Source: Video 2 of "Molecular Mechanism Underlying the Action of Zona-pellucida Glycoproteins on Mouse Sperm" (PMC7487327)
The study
The authors examine how mouse sperm respond to glycoproteins of the egg coat, using fluorescent calcium and pH indicators, knockout mice and analysis of flagellar beating.

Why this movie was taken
It is part of the motility description of sperm from Slc9b1-knockout mice, which lack NHA1, a sodium/proton exchanger of the flagellum. Movie S1 is the wild-type counterpart. A sperm tethered to the glass of a shallow perfusion chamber is filmed before and after perfusion with 25 mM NaHCO3, which activates the soluble adenylyl cyclase that makes cAMP. A printed label reads "NHA1-KO sperm at 0 mM" at the start. Imaging is dark-field at 37 °C with a 10x objective and 1.6x extra lens; the sperm appears white on black, with no fluorescent marker. The method states recording at 200 frames per second; the playback speed of this file is not given, many of its frames are repeats, and no clock or scale bar is stated for it.

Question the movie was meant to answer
How does the flagellum of a sperm without NHA1 beat along its length, and does the beat differ before and after bicarbonate?

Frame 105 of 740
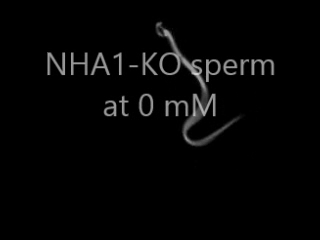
The system is a single mouse sperm, anchored by its hook-shaped head so that the flagellum can swing freely. Behind the head lies the midpiece, packed with mitochondria and probably only the first fifth or so of the tail, followed by the long principal piece and a thin end piece. Dyneins burn ATP to slide the axoneme's microtubule doublets, and because sliding is restrained and switches from side to side, it becomes bends that travel toward the tip. Bicarbonate normally stimulates soluble adenylyl cyclase; the resulting cAMP activates PKA and speeds the beat. This cell lacks NHA1, a sodium/proton exchanger of the principal piece (PMC4823964), so the experiment asks whether losing that route of proton export alters the waveform or the bicarbonate response.

Now the sperm is in its basal state, without added bicarbonate. The proximal flagellum curves only gently, while the principal piece carries an opposing bend and then a tight turn that points the tip partly back toward the head. Opposite bends coexisting along one tail fit a wave in transit, and smearing just before the tight turn suggests that this segment moved during exposure, so the axoneme is probably active. So without NHA1 the flagellum can still bend strongly, but one frame cannot give frequency or wave direction.

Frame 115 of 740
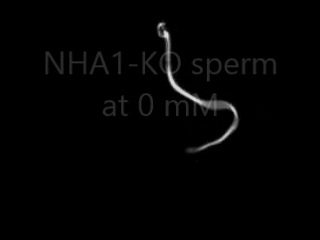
The axoneme is propagating bends from base to tip, confirming that this NHA1-deficient sperm beats actively before bicarbonate. The tight turn moves tipward, shortening the end beyond it until the turn runs off the tip. The opposing bend behind it follows, widening into the main distal curve, while a bend that began near the head sharpens in the proximal flagellum. The tip has swung from one side to the other, so the cell has gone through roughly half a beat.

Underneath, the doublets on opposite sides of the axoneme probably take turns driving sliding, so each new bend reverses the last. The head stays tethered while the proximal flagellum changes angle, so the base takes part in the beat. The exchanger is therefore not needed for basal wave propagation, but unknown playback speed prevents a frequency estimate.

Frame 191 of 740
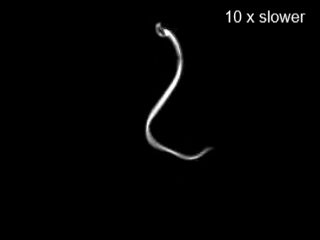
The NHA1-deficient sperm keeps up a sustained two-sided beat: the tip swings across the cell's axis and back several times, so the half-beat seen earlier was not an isolated stroke. By the current frame, a broad bend has formed just behind the head, while the opposite bend, which occupied the proximal tail shortly before, now lies in the distal flagellum, fitting continued propagation toward the tip.

Both directions reach strong curvature, so dynein activity probably alternates between the two sides of the axoneme without locking to one. The head rocks on its tether as the base changes angle, presumably because it takes up the opposing reaction forces. Tighter and more open distal curves both occur, but these shapes mix with beat phase and show no sustained change of waveform.

A "10 x slower" label now appears. With 200 frames per second at the camera and about two new images in every three file frames, one beat of 16 to 25 file frames lasts roughly 55 to 85 ms, or 12 to 18 beats per second. This is brisk for resting mouse sperm; another study measured 8.0 ± 3.7 Hz (PMC4298566). Nothing indicates that bicarbonate has arrived, so this still represents basal beating.

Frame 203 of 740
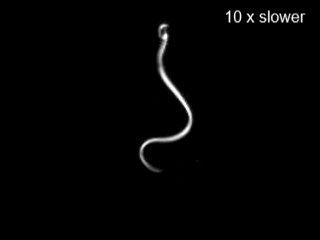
The flagellum starts the reverse half of its beat at the base while the previous bends are still running out through the tip. The broad bend behind the head travels into the distal half and tightens, and the opposite bend ahead of it moves toward the end, leaving less and less tail beyond it. Behind the head the tail first straightens and then curves the other way, so three alternating bends now share one flagellum.

That overlap means the basal end switches before the distal end has finished, so dyneins at different points are probably in different phases. The base bends gently, probably because the mitochondrial sheath and thick outer dense fibres stiffen it. Bends that sharpen as they travel imply that motors all along the tail keep adding energy against drag. In other work on mouse sperm, glycolysis in the principal piece helps supply that ATP. The head pivots as the base reverses. Travel looks uneven, but repeated frames could cause that, and no bicarbonate effect can be identified.

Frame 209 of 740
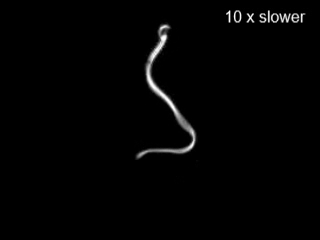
The flagellum completes the handover from one beat to the next: the oldest bend runs out through the tip while the reverse bend behind the head deepens and moves tailward. The hooked end unrolls until only a slight turn remains, and the large bend behind it moves distally and tightens into a sharp corner. Little active length probably remains beyond the oldest bend to hold its curvature, so elasticity and drag would help straighten the thin end.

The growing basal bend implies that dyneins on the newly active side keep sliding doublets after the switch. It also shows that the stiff base can curve more than gently. Ahead of the sharp corner, a stretch of tail looks broad and faint. This is probably that segment sweeping sideways during exposure rather than swelling, as the corner itself stays crisp. Bend tightening along the tail therefore persists without NHA1, with no sign of a bicarbonate response.

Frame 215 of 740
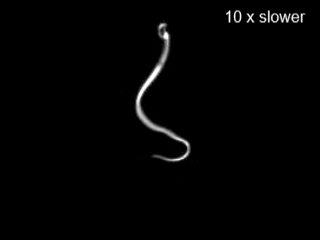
The flagellum starts another reversal at its base, so the beat comes round again while the two previous bends are still travelling. The bend that had been deepening behind the head now occupies mid-tail, and the tail just behind the head has begun to curve the opposite way as the head pivots. Farther out, the sharp corner has become a hairpin closer to the tip, and the tail beyond it is shorter. The oldest bend has almost gone.

The basal dyneins have therefore probably switched sides again. Most of the hairpin's extra folding probably comes from the following bend reorienting the tail leading into it, with continued local sliding adding to it. The broad, faint stretch now lies between the two moving bends, where sideways sweep is expected to be large; this supports motion blur, although some out-of-plane tilt is possible. Basal switching thus repeats without NHA1. There is still no sign of a bicarbonate response.

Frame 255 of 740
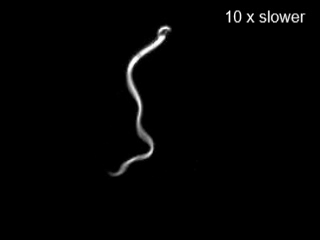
The flagellum repeats its beat almost exactly for one further cycle and then departs from it. Mid-tail bends run out to the tip and reverse bends replace them at the base, bringing the cell back to nearly the same shapes about 20 file frames apart, so basal dynein switching has been fairly regular. By now, though, the bend behind the head has barely advanced while the distal tail has reshaped. The head stays pivoted, and the mid-tail carries shallow, closely spaced undulations rather than one large bend.

The base has therefore probably delayed its handover, letting distal and proximal dyneins fall out of their usual phase relation. The tail has also shifted toward one side over successive beats, which could reflect biased sliding, a turn of the cell on its tether, or fluid drag. Bicarbonate would be expected to speed the beat, so one irregular cycle is not evidence of its action. Without NHA1, beating continues, but its rhythm here is not perfectly steady.

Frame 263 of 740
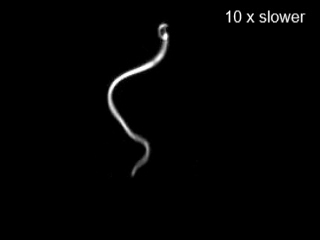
The base completes its delayed handover and the flagellum returns to a large, orderly wave. The bend that had stalled behind the head now grows and moves into mid-tail, while the tail just behind the head curves the opposite way and the head pivots, so basal dyneins have probably switched sides. The shallow mid-tail undulations prove to be travelling bends: one sharpens as it moves tipward and becomes the main distal turn, while the older corner ahead of it runs out toward the tip, leaving only a slight curve near the end.

The crowding was therefore a brief phase mismatch between base and distal tail, not a lasting change of waveform. The growing bend probably gains curvature from continued sliding along the principal piece. Most of the pivot and distal clearing comes in one abrupt step, but uneven frame sampling could produce this, so it does not show faster beating. Without NHA1, the axoneme can recover its rhythm; no bicarbonate response is evident.

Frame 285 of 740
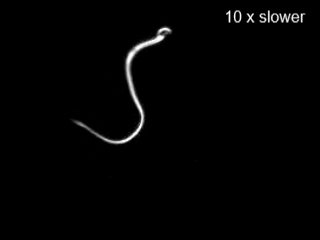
The flagellum carries a whole handover from base to tip without the stall seen one beat earlier, so the NHA1-deficient cell has regained its two-sided rhythm. The mid-tail bend moves tipward, tightens into a hairpin, shrinks to a hook and runs off the end. The opposite bend from behind the head follows it and becomes the broad distal curve, swinging the released tip across to the other side. Before that hairpin clears, the tail behind the head has already curved the other way. This new bend then deepens as the head pivots, probably because basal dyneins switched sides early and kept sliding.

The reversal appears first just behind the head, roughly an eighth of the way along the tail, and then moves past a fixed dim-to-bright step at about one-sixth. That step probably marks the midpiece's junction with the principal piece, although dark-field brightness also varies with tilt. If so, the new bend starts within the midpiece and reaches the NHA1-bearing principal piece only afterwards. Travel from base to tip looks progressive, which weakens the idea of a lasting timing defect. Nothing indicates a bicarbonate response.

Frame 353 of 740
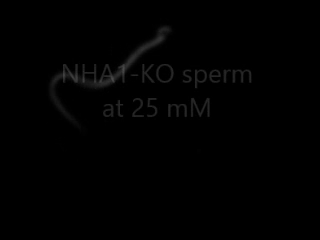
The NHA1-deficient flagellum keeps up its two-sided beat until the basal record ends. Bends still start behind the pivoting head, and the distal tail alternates between an opening turn one way and a turn or hairpin the other, so the axoneme keeps switching sides without arresting or locking into one curvature. After the stalled beat, the basal reversals return about every 25 to 27 file frames, or roughly 85 ms, so basal switching is fairly regular again, though slower than in the first beats. Short opposing bends crowd the distal half around frames 309–321, as they did during the stall, but here the base does not pause; base and distal tail can therefore differ in wavelength without the rhythm breaking.

The beat's mean direction does drift. In similarly shaped strokes, the mid-tail and distal turn lie farther to one side than at the start of this interval, continuing the earlier shift. The cell probably swivels on its tether, though a small bias in sliding between the two sides could contribute.

The fading of the sperm as the "25 mM" title appears is an edit, not physiology. These last beats most likely still belong to the basal clip, so they form the baseline for judging bicarbonate.

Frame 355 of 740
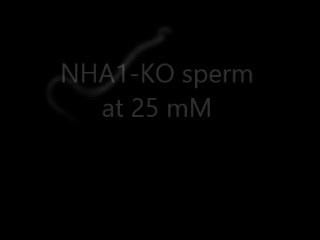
The NHA1-deficient flagellum advances one wave a little further as the clip fades, so the axoneme keeps working through the title change. The mid-tail bend deepens and shifts slightly tipward, and the opposite distal turn moves toward the end, folding the tip back at a steeper angle and apparently leaving a shorter stretch beyond it. Fading may hide some of the thin end piece. The tail nearer the head also curves more strongly, while the head barely changes angle.

The fraction of a beat seen here fits dyneins still sliding doublets within a growing proximal bend, while earlier bends travel ahead of it. The small step adds no new waveform and says nothing about frequency. The continuity of shape and position with the previous beat suggests this is still the basal clip, so the "25 mM" title does not yet mark a bicarbonate-treated cell.

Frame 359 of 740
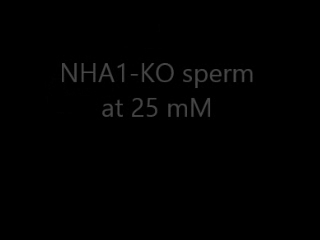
The NHA1-deficient flagellum carries the same wave one step further before the basal record closes. The mid-tail bend swings farther out and deepens, the tail leading into it turns more steeply, and the opposite distal turn shifts tipward into a tighter hook, while the head scarcely moves. Dyneins have therefore probably kept sliding doublets on the same side, with no new basal reversal yet. The end piece is too faint to judge how much tail remains beyond the hook.

The cell then disappears as the clip fades to its title, so the current frame tells us nothing about beating, arrest or detachment. The baseline is an active, two-sided, slightly irregular beat. If bicarbonate signalling is intact, cAMP and PKA should speed it. In other work, loss of NHA1 and the related NHA2 lowered soluble adenylyl cyclase and motility, so a weaker response is possible, but none can be assessed yet.

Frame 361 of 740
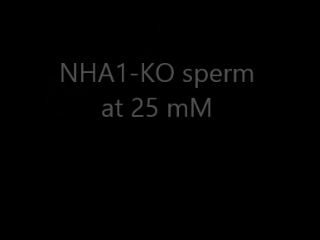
No sperm can be seen in this interval, only the title announcing the 25 mM condition, so the NHA1-deficient flagellum gives no evidence about its beat here, and the blank must not be read as arrest or detachment.

The cut matters for interpretation. Bicarbonate probably entered the chamber during time that this file leaves out, so the movie cannot show how quickly soluble adenylyl cyclase, cAMP and PKA act on the axoneme. It can only compare a state before bicarbonate with one after it. That comparison will be firmest if the next clip shows the same cell, on the same tether and at the same playback speed. If signalling still works without NHA1, reversals at the base should come closer together, perhaps with a changed bend amplitude; a beat like the slightly irregular baseline would suggest a weak response.

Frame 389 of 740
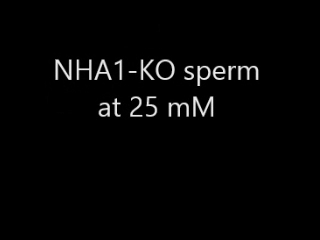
The sperm remains out of view while the 25 mM title brightens, so this interval adds nothing about how the NHA1-deficient flagellum beats or whether bicarbonate has acted on it. The title names the condition of the coming clip; it does not mark when bicarbonate reached the cell, and the length of the title cannot be read as incubation time.

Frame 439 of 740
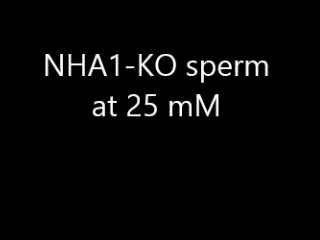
The NHA1-deficient sperm stays out of view throughout this interval, with only the 25 mM title on screen, so nothing new is learned about its flagellar beat or its response to bicarbonate. The biological state is simply unobserved here: the last evidence remains the active, two-sided and slightly irregular basal beat. When a cell reappears, the useful test will be whether reversals behind the head come closer together than the roughly 25 file frames per cycle averaged over the baseline (range about 17 to 33), provided that both clips play at the same speed.

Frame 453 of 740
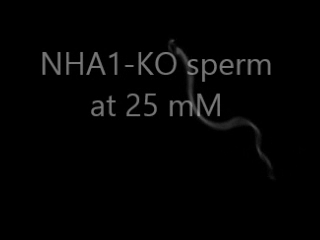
The NHA1-deficient flagellum beats actively in the clip titled 25 mM, so exposure to bicarbonate has not arrested it. As the sperm fades in, its tail already carries opposing bends. The bend in the proximal tail deepens and travels into mid-tail, the opposite bend ahead of it sharpens into a corner and moves tipward, and the broad distal curve shrinks to a hook and runs off the tip. The tail just behind the head then begins to curve the other way as the head end changes angle, so basal dyneins have probably switched sides before the earlier bends have cleared.

This repeats the overlapping, base-to-tip pattern of the baseline. Somewhat less than half a beat passes in about ten file frames, within the range of the basal beats, so no acceleration is obvious. But one partial beat, with unconfirmed matching playback speed and cell identity, cannot settle whether cAMP signalling has changed the beat.

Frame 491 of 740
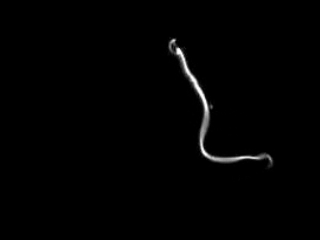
The NHA1-deficient flagellum completes a full two-sided beat in the 25 mM clip and starts another, returning to nearly the same shape. A bend formed behind the head travels through mid-tail, sharpens into a distal corner, and then becomes the terminal turn. Meanwhile the base curves the opposite way and back again as the head pivots, so basal dyneins have probably switched sides twice.

Matching shapes recur about 25 file frames apart, the same as the average basal cycle, so the usual bicarbonate-driven rise in cAMP and beat frequency is not evident. That would fit the lower cAMP and soluble adenylyl cyclase protein reported without NHA1 (PMC4823964).

One thing does differ from the basal beat. The bend in one direction stops at about 60% of the tail's length and stays there as a sharp corner (frames 471–477) while the tail beyond it keeps moving, then lets go and runs to the tip. Before bicarbonate, the same bend slid through this point without pausing. A locally stiff, damaged or otherwise altered segment could hold it. With unconfirmed playback speed and cell identity, both conclusions are tentative.

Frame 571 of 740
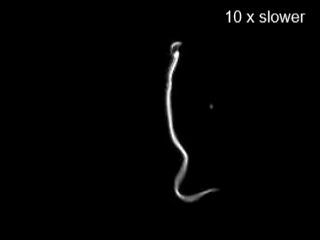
The NHA1-deficient flagellum keeps a two-sided beat through about three more cycles. The tail behind the head curves one way and then the other as the head pivots, and each reversal is followed by alternating bends farther out, so basal dyneins probably keep switching sides. Cycles last 21 to 29 file frames, about 25 on average, which is the basal value. The "10 x slower" label now matches the basal clip, so both run at about 12 beats per second. A bicarbonate-driven acceleration is therefore still absent, as a weak cAMP response would predict; the movie does not measure cAMP.

The corner at about 60% of the tail forms again at the same place (frames 497–501 and 519–525) and each time releases only after the base has built its next bend. A bend that returns to one site suggests a local property of the tail there. Around 543–555 the distal tail instead carries several short bends, so the pattern beyond mid-tail varies from beat to beat.

The mean direction of the tail swings to one side over successive beats while a nearby particle stays fixed, so the cell probably swivels on its tether. Both bend directions persist, with no sustained shift to the deep, one-sided bending of hyperactivated sperm.

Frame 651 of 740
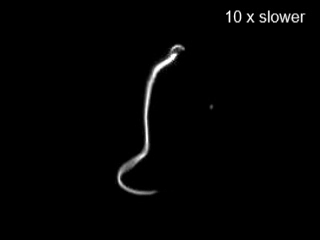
The NHA1-deficient flagellum goes on beating to both sides with bicarbonate, but its proximal tail now bends more deeply. Early in the interval the stretch behind the head curves only gently. In the later strokes it arcs strongly one way and then angles sharply the other, with the head pivoting in step. Basal dyneins may therefore be building more sliding before they switch. Strong basal bends also occurred before bicarbonate, so this is not clearly a cAMP response.

Base reversals come about 23 to 29 file frames apart, giving no sign of acceleration. The corner at about 60% of the tail is brief early in the interval but is held for most of frames 623–635 and re-forms by 651, while short bends run through the tail beyond it. The segment beyond the corner therefore keeps beating even while the main bend is delayed, so the hold is not an arrest of the distal dyneins. The tail's mean direction drifts farther to the same side, consistent with continued swivelling on the tether, and both bend directions persist.

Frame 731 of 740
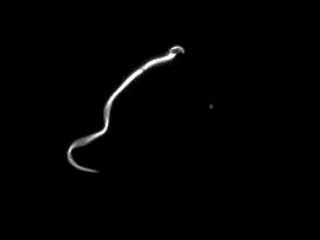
The NHA1-deficient flagellum keeps its two-sided rhythm through this interval, alternating between a broad opening distal curve and a small terminal hook as the head pivots. Base reversals are about 23 to 28 file frames apart, so the beat is no faster than before bicarbonate. The wild-type movie shows what a response looks like: its cycle shortens from about 31 to about 18 file frames.

The proximal bends do not stay deep. The arc behind the head is strong in the first strokes and shallower in the last, and the final stroke spreads this curvature into mid-tail, with opposite bends packed more closely beyond it. The earlier deepening was therefore probably stroke-to-stroke variation in basal sliding rather than a growing cAMP response. The corner at about 60% of the tail is held once more in frames 681–687 and then releases.

The tail's mean direction turns farther the same way, probably by swivelling on the tether. Within this one cell, bicarbonate leaves wave propagation intact without acceleration. Weak cAMP signalling would fit, but this movie alone cannot show it.

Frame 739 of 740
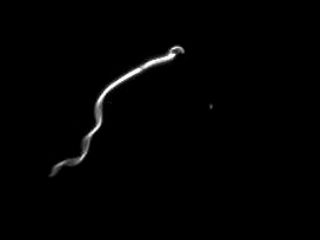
The NHA1-deficient flagellum ends its record with short bends crowding its distal half while the base holds one side. The broad distal curve shrinks into a hook, runs off the tip and swings the end outward, while a new pair of small opposing bends appears in mid-tail. The arc leading out of the proximal tail stays curved the same way and barely advances, and the head hardly pivots.

Distal dyneins are therefore probably cycling through short, shallow bends while the base has not yet reversed. Faint, broadened stretches between crisp bends fit rapid sideways movement during exposure, so the distal tail remains active.

This is not a new state. Similar crowding came and went before bicarbonate and in several earlier beats of this clip, including the preceding one (frames 709–713), each time followed by a large bend from the base. The likeliest reading is the same passing phase of the cycle, here with a slow basal handover. The movie ends before the base reverses, so recovery is not seen, and the earlier strokes show no acceleration.

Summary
A mouse sperm, tethered by its head, beats because axonemal dyneins slide microtubule doublets. Sliding reverses from side to side, so alternating bends form near the base and travel through the principal piece to the tip. Before bicarbonate (frames 105–359), the NHA1-deficient cell beat to both sides, and a new basal bend began before older ones cleared the tip (203–215). The cycle averaged about 25 file frames (range 17–33), quickest at the start and longest around 255, when the base stalled while short bends crowded the mid-tail. The large wave had returned by 263–285. No sperm was visible from 359 to about 440, so bicarbonate's arrival is not shown. In the 25 mM clip the two-sided wave continued with a cycle of about 26 file frames (21–29). Bends in one direction now repeatedly paused as a sharp corner about 60% along the tail (471–477, 519–525, 623–635, 681–687). Deeper basal bends near 651 did not persist. At 731–739 short bends again crowded the distal tail while the base barely advanced, and the record ended there.

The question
The movie answers this for one cell. Without NHA1, alternating bends form behind the head, sharpen as they travel and leave at the tip (105–115, 203–215, 263–285). With 25 mM bicarbonate, propagation and two-sided bending persist and the rate does not change: about 12 beats per second in both clips, if the "10 x slower" label and 200-frame-per-second recording apply. The wild-type movie, measured the same way, speeds up from about 31 to 18 file frames per cycle, roughly 10 to 17 beats per second. Without NHA1 the resting beat is thus no slower than in that wild-type cell, but the acceleration is missing. Weak cAMP signalling would fit; sperm without NHA1 had less cAMP and less soluble adenylyl cyclase protein in other work (PMC4823964), and cAMP alone can speed mouse sperm from about 7 to 18 Hz (PMC4298566). This movie does not measure cAMP, and one cell per genotype, missing perfusion time and unconfirmed cell identity prevent a firm conclusion.

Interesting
First, the corner at 60% of the tail returns to the same site in most 25 mM beats, but the basal bends slid past it and the wild-type movie shows no such site. I am fairly sure of the pattern, unsure of the cause: a stiff or damaged segment, a bicarbonate effect, or a different cell. Returning the same cell to bicarbonate-free medium, and repeating this in many cells, would separate these.

Second, short bends can run through the distal tail while the base holds one curvature (255, 309–321, 543–555, 709–713, 739). Comparable short bends appear in the wild-type sperm with bicarbonate, so they are probably not a consequence of losing NHA1. Proximal and distal dyneins may lose their usual phase relation. Curvature maps from many cells would test this.

Third, the tail's mean direction rotates by about 70° the same way in each clip (119–345, 479–739), and the wild-type cell turns the same way too. The hooked head turns as well, favouring swivelling on the tether, perhaps driven by a slightly asymmetric or three-dimensional beat, rather than an effect of NHA1 loss. Three-dimensional imaging would show its origin.

Fourth, in the handover of 263–285 the new bend appears first just behind the head and then crosses a fixed brightness step about one-sixth along the tail, probably the midpiece–principal piece junction. If so, reversal starts in the midpiece, ahead of where NHA1 normally sits. An annulus marker with high-speed curvature analysis would test it.

